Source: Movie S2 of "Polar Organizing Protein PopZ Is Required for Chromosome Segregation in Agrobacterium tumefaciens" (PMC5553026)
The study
The authors examine where PopZ is located and what it does in A. tumefaciens, a rod-shaped alphaproteobacterium that grows by adding cell wall at one pole, and compare it with the related species Caulobacter crescentus.

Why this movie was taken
To follow PopZ through the cell cycle in living cells. The only copy of popZ is an mChy-PopZ (mCherry) fusion expressed from the native popZ promoter in a popZ deletion strain; shape and growth rate are like wild type. Red is mChy-PopZ fluorescence, overlaid on a grayscale phase-contrast image. Single panel, with three well-separated cells in the first frame. Cells sit on a 1% agarose pad with growth medium at room temperature, under a wide-field microscope with a 100x objective. There are 17 frames; the frame interval and scale are not given, and no clock is printed.

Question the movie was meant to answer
Where in the cell is PopZ, and does its distribution change as cells grow and divide?

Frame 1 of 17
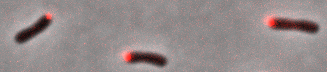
Each of these three Agrobacterium rods is polarized, having gathered most of its detectable PopZ at one pole and left no comparable focus at the other. Agrobacterium elongates by inserting new wall at one pole, the growth pole, while the old pole stays largely inert. After division, the fresh poles made at the septum normally become the daughters' growth poles. PopZ is a small protein that self-assembles into a polar scaffold. In Caulobacter it tethers the chromosomal centromere through ParB, starting at the old pole and later occupying both. In Agrobacterium, other work finds that PopZ is needed to anchor the chromosomal origin only at the new, growing pole [PMC9239152]. Because mChy-PopZ is the only PopZ here and runs from its native promoter, its signal should report the working pool.

The cap is compact and strong in two cells and smaller and weaker in the third, which may reflect cell-cycle stage, PopZ amount or focus. The bodies of the two brighter cells carry a faint signal clearly above the surrounding agarose, which could be unassembled PopZ, with some autofluorescence. The cell with the most body signal is already about a fifth narrower at midcell, so it is probably starting to divide; the other two show no clear waist. One frame cannot say whether the marked pole is growing or old; elongation, and where PopZ sits when the cells divide, will test that.

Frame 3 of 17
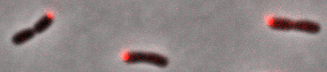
Two of the cells are now dividing while PopZ stays at its original pole. The cell with the weakest PopZ cap had only slight narrowing at first, but by frame 3 its midcell is pinched to little more than half its width. It thereby overtakes the cell furthest from it, which was already narrowed at the start and deepens more slowly. The middle cell has no deepening waist but is still growing: it lengthens by nearly a tenth, more than the slower divider. Constriction probably reflects an FtsZ-based division machine drawing the envelope inward as septal wall is built, though neither is labelled here.

No PopZ focus has appeared at either constriction, so early constriction alone does not bring in a detectable cluster. If nothing changed before separation, only one daughter would inherit the cap. All three caps hold about the same strength as the waists deepen. The weak cap was weak from the start, and the cell that was first to narrow has a strong one, so cap strength probably reflects PopZ content more than progress of constriction. The small elongation still does not identify the growing pole.

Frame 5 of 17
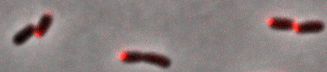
PopZ is now assembling at the division site late in constriction, so the poles being made there acquire it at about the time the daughters separate. In the first divider a distinct focus is already at the waist in frame 4, brighter than the dimmed cap, and strengthens by frame 5. In the second, a faint signal in frame 4 becomes a focus as bright as its cap one frame later. The halves bend against each other, suggesting separation is close or complete. The middle cell has pinched by only about a third and has no midcell focus, so deep constriction seems to be required.

The first divider's cap weakens as the new focus grows, falling to about two fifths of its peak brightness; the second's shrinks but is still strong. The middle cell's cap persists, which argues against general bleaching. PopZ probably leaves the old site and reassembles. New synthesis or capture of diffuse PopZ could contribute too, and the brightest foci reach the display limit, so loss and gain cannot be balanced. The first divider's focus lies mainly on the previously capped daughter; the second's straddles the junction, leaning toward the uncapped one. Arrival at future growth poles suggests that the original cap also marked a growth pole, where other work places Agrobacterium PopZ [PMC5686542].

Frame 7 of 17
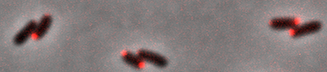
PopZ is switching poles within individual newborn cells, leaving the inherited cap for the pole just made by division. The second divider shows this best: its junction focus splits into one focus on each daughter as they slip past each other, then the previously capped daughter almost loses its old cap while its new-pole focus strengthens. These opposite changes in one apparently separated cell favour disassembly and recapture over bleaching, though new synthesis could add to the gain.

The middle cell repeats the sequence: its halves kink apart in frame 6 with only faint PopZ at the capped daughter's new pole, which becomes a strong focus by frame 7 as the old cap shrinks. Its sister has at most a trace, and the first divider's uncapped daughter still has no clear focus. Sharing between sisters therefore varies, perhaps depending on whether PopZ reaches the septum before the cytoplasm seals. Poorly supplied daughters would then have to synthesize their own.

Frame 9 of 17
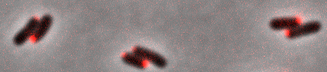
The sister daughters that lacked PopZ are now building their own new-pole clusters, so the unequal sharing at division was at least partly a delay. The first divider's uncapped daughter has only a hint in frame 8 and a small, distinct focus by frame 9, and the middle pair's uncapped daughter strengthens its trace in the same way. Because the sisters appear separated, fresh synthesis or gathering of diffuse PopZ is likelier than transfer.

The last traces of the old caps disappear from the first and second dividers' capped daughters, while the middle pair's, which divided last, still keeps a weaker one that dims by frame 9. Switching therefore finishes only after separation.

All three pairs overlap more, yet their outer poles barely move. Simple sliding would draw those poles together, and the distance from each followed PopZ focus to that daughter's old pole grows by roughly a tenth. The daughters are therefore lengthening, with the PopZ-marked new poles advancing. This supports PopZ marking growth poles, though without a label on the wall, insertion elsewhere cannot be excluded.

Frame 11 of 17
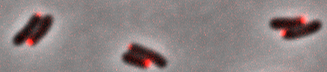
All six daughters now carry a single PopZ cluster at the pole made by division, so each has returned to the one-capped state seen at the start. The last inherited cap, on the middle pair's capped daughter, is still visible in frame 9 and undetectable by frame 10. Its new-pole focus gains only about a tenth and is already near the display limit, which would hide a larger rise. These frames therefore show loss from the old pole but cannot say whether that PopZ was recaptured or degraded. Its sister's focus is still small but more distinct by frame 11, consistent with continuing synthesis or gathering.

Each cluster stays at its tip as that tip advances past the sister, most clearly in the second divider's pair, while the outer poles hardly move. The daughters are thus lengthening, and PopZ keeps its place at the probable growth pole instead of being left behind in older wall. No daughter has acquired a second cluster, unlike Caulobacter, where PopZ later becomes bipolar, though these cells are still early in their cycle.

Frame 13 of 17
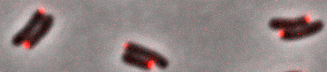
Growth now dominates: each daughter lengthens and keeps its single PopZ cluster at the advancing new pole. In the first divider's pair, both marked tips push further past the sister while the unmarked old poles stay almost fixed, as if anchored. The other pairs do the same, though the second divider's old poles also creep outward slightly. Because PopZ is cytoplasmic, it can stay at the tip without moving with the wall; probably it is continually held or recaptured there while wall is added nearby.

The late-supplied daughters of the first and middle pairs brighten gradually while their sisters' clusters remain strong. With the sisters now separate, this favours new synthesis or gathering over transfer, and argues against dominant bleaching.

No daughter has a clear constriction or a second PopZ cluster. A pinpoint in one second-divider daughter is probably detector noise, being smaller than optical blur and previously outside the cell, so it is not midcell PopZ.

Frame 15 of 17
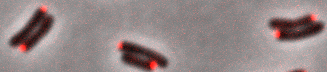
The daughters continue to elongate with PopZ held only at the new pole, so switching is followed by a long stable phase. The second divider's pair and the middle pair give the best evidence: all four PopZ-marked tips advance in small steps while the unmarked old poles stay almost still. The middle pair's late-supplied daughter extends its tip well beyond its sister's old pole, so a delayed PopZ supply has not visibly stopped growth there. Its cluster also remains clear, consistent with continued accumulation.

In the first divider's pair, one unmarked old pole now moves outward too, so "almost fixed" no longer describes that pair. The daughter may be pushed or dragged by its growing sister, but growth away from the PopZ pole cannot be ruled out without a wall label.

No midcell cluster or clear constriction appears. The pinpoint now lies between the second divider's daughters, further evidence that it is not cellular PopZ.

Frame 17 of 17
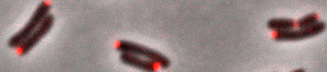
One second-divider daughter is starting a second round of division, and PopZ is again leaving the growing pole for the division site. This daughter was only bent in frame 15. It has a waist by frame 16, still without a PopZ focus, and in frame 17 a diffuse PopZ signal fills that waist, broader and stronger than the noise pinpoint beside it. Its polar cap dims slightly in frame 16 and to about half in frame 17, while its sister, still without a waist, keeps a strong cap. A loss confined to the dividing cell argues against bleaching, though defocus of its tip could contribute. The order matches the first round: constriction, then PopZ arrival. Probably the polar scaffold loosens as polar growth ends and PopZ is captured at the septum, the source of the next growth poles, perhaps with new synthesis.

The other pairs keep elongating with PopZ at their advancing tips, so the stable phase seems to end with each cell's own division, not at a shared time. Separation of this new division is not captured.

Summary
The system is a growth-pole cycle in which PopZ marks one pole of each Agrobacterium rod and moves to the division site as that pole's phase ends. The frame interval is not given, so times are frame numbers. In frame 1 each of three cells has one PopZ cap, and one is already slightly narrowed at midcell. Two constrict by frame 3 without midcell PopZ, which arrives in frame 4 and is strong in both by frame 5. The middle cell follows in frames 6-7. As the daughters separate, new-pole clusters strengthen while inherited caps fade, the last being gone by frame 10. Daughters with little PopZ at first build their own clusters, so all six have one by frame 11. From frames 11 to 15 they elongate, with PopZ kept at advancing new poles and old poles mostly still. In frames 16-17 one daughter constricts again, its cap halves and PopZ appears at its waist. PopZ is probably released and recaptured, with new synthesis contributing. In Caulobacter new-pole PopZ comes from new synthesis while older PopZ stays at the old pole [PMC10127582]; here the old caps vanish, but the movie cannot separate recapture from degradation plus synthesis, partly because bright foci reach the display limit.

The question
The movie answers this clearly for location and partly for what the pole is. PopZ sits in one polar cluster for most of the cycle (frames 1-3, 11-15). It appears at midcell only after constriction is visible (frames 4-7, again in 17), then occupies the new poles while the inherited cap disappears (fading from frame 4, gone by 10). Old and new sites coexist in each dividing cell or capped daughter for a few frames, between frames 4 and 9, and again in 17, but no cell settles into the lasting bipolar pattern known from Caulobacter. Advancing marked tips and nearly still old poles support PopZ marking the growth pole, in line with other work [PMC5686542], but wall insertion is unlabelled here. The second cycle rests on one daughter, whose separation is not captured.

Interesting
First, sisters inherit PopZ unequally. The uncapped daughters of the first and middle dividers start with little or none and fill in later (from frames 7-9 on), while the second divider shares more evenly. In companion movies of the same paper, the previously capped daughter again starts with the larger cluster in all three first divisions examined. PopZ may assemble on the capped side of the septum, before or after the cytoplasm seals. The inequality is clear, the cause uncertain; photobleaching one sister during constriction would show when exchange stops, and blocking translation would test new synthesis.

Second, growth does not obviously scale with cluster brightness. The middle pair's late-supplied daughter starts about 1.6 times as long as its sister, because the mother pinched nearer its capped pole. Both then elongate by similar proportions, roughly three quarters from frame 7 to 17, although the late daughter's cluster is dimmer throughout. A little PopZ may suffice, or tip growth may not need a large cluster. Confidence is low to moderate; PopZ depletion with a fluorescent D-amino acid label would test it.

Third, sisters may differ in cycle timing. In the second divider's pair, the daughter that inherited the old cap constricts first. Inheriting the mother's growth pole might shorten the cycle, but this is one pair, and in a companion movie of the same paper one sister pair follows this order and another reverses it, so chance is likely. Tracking many sister pairs with FtsZ and ParB labels would tell.

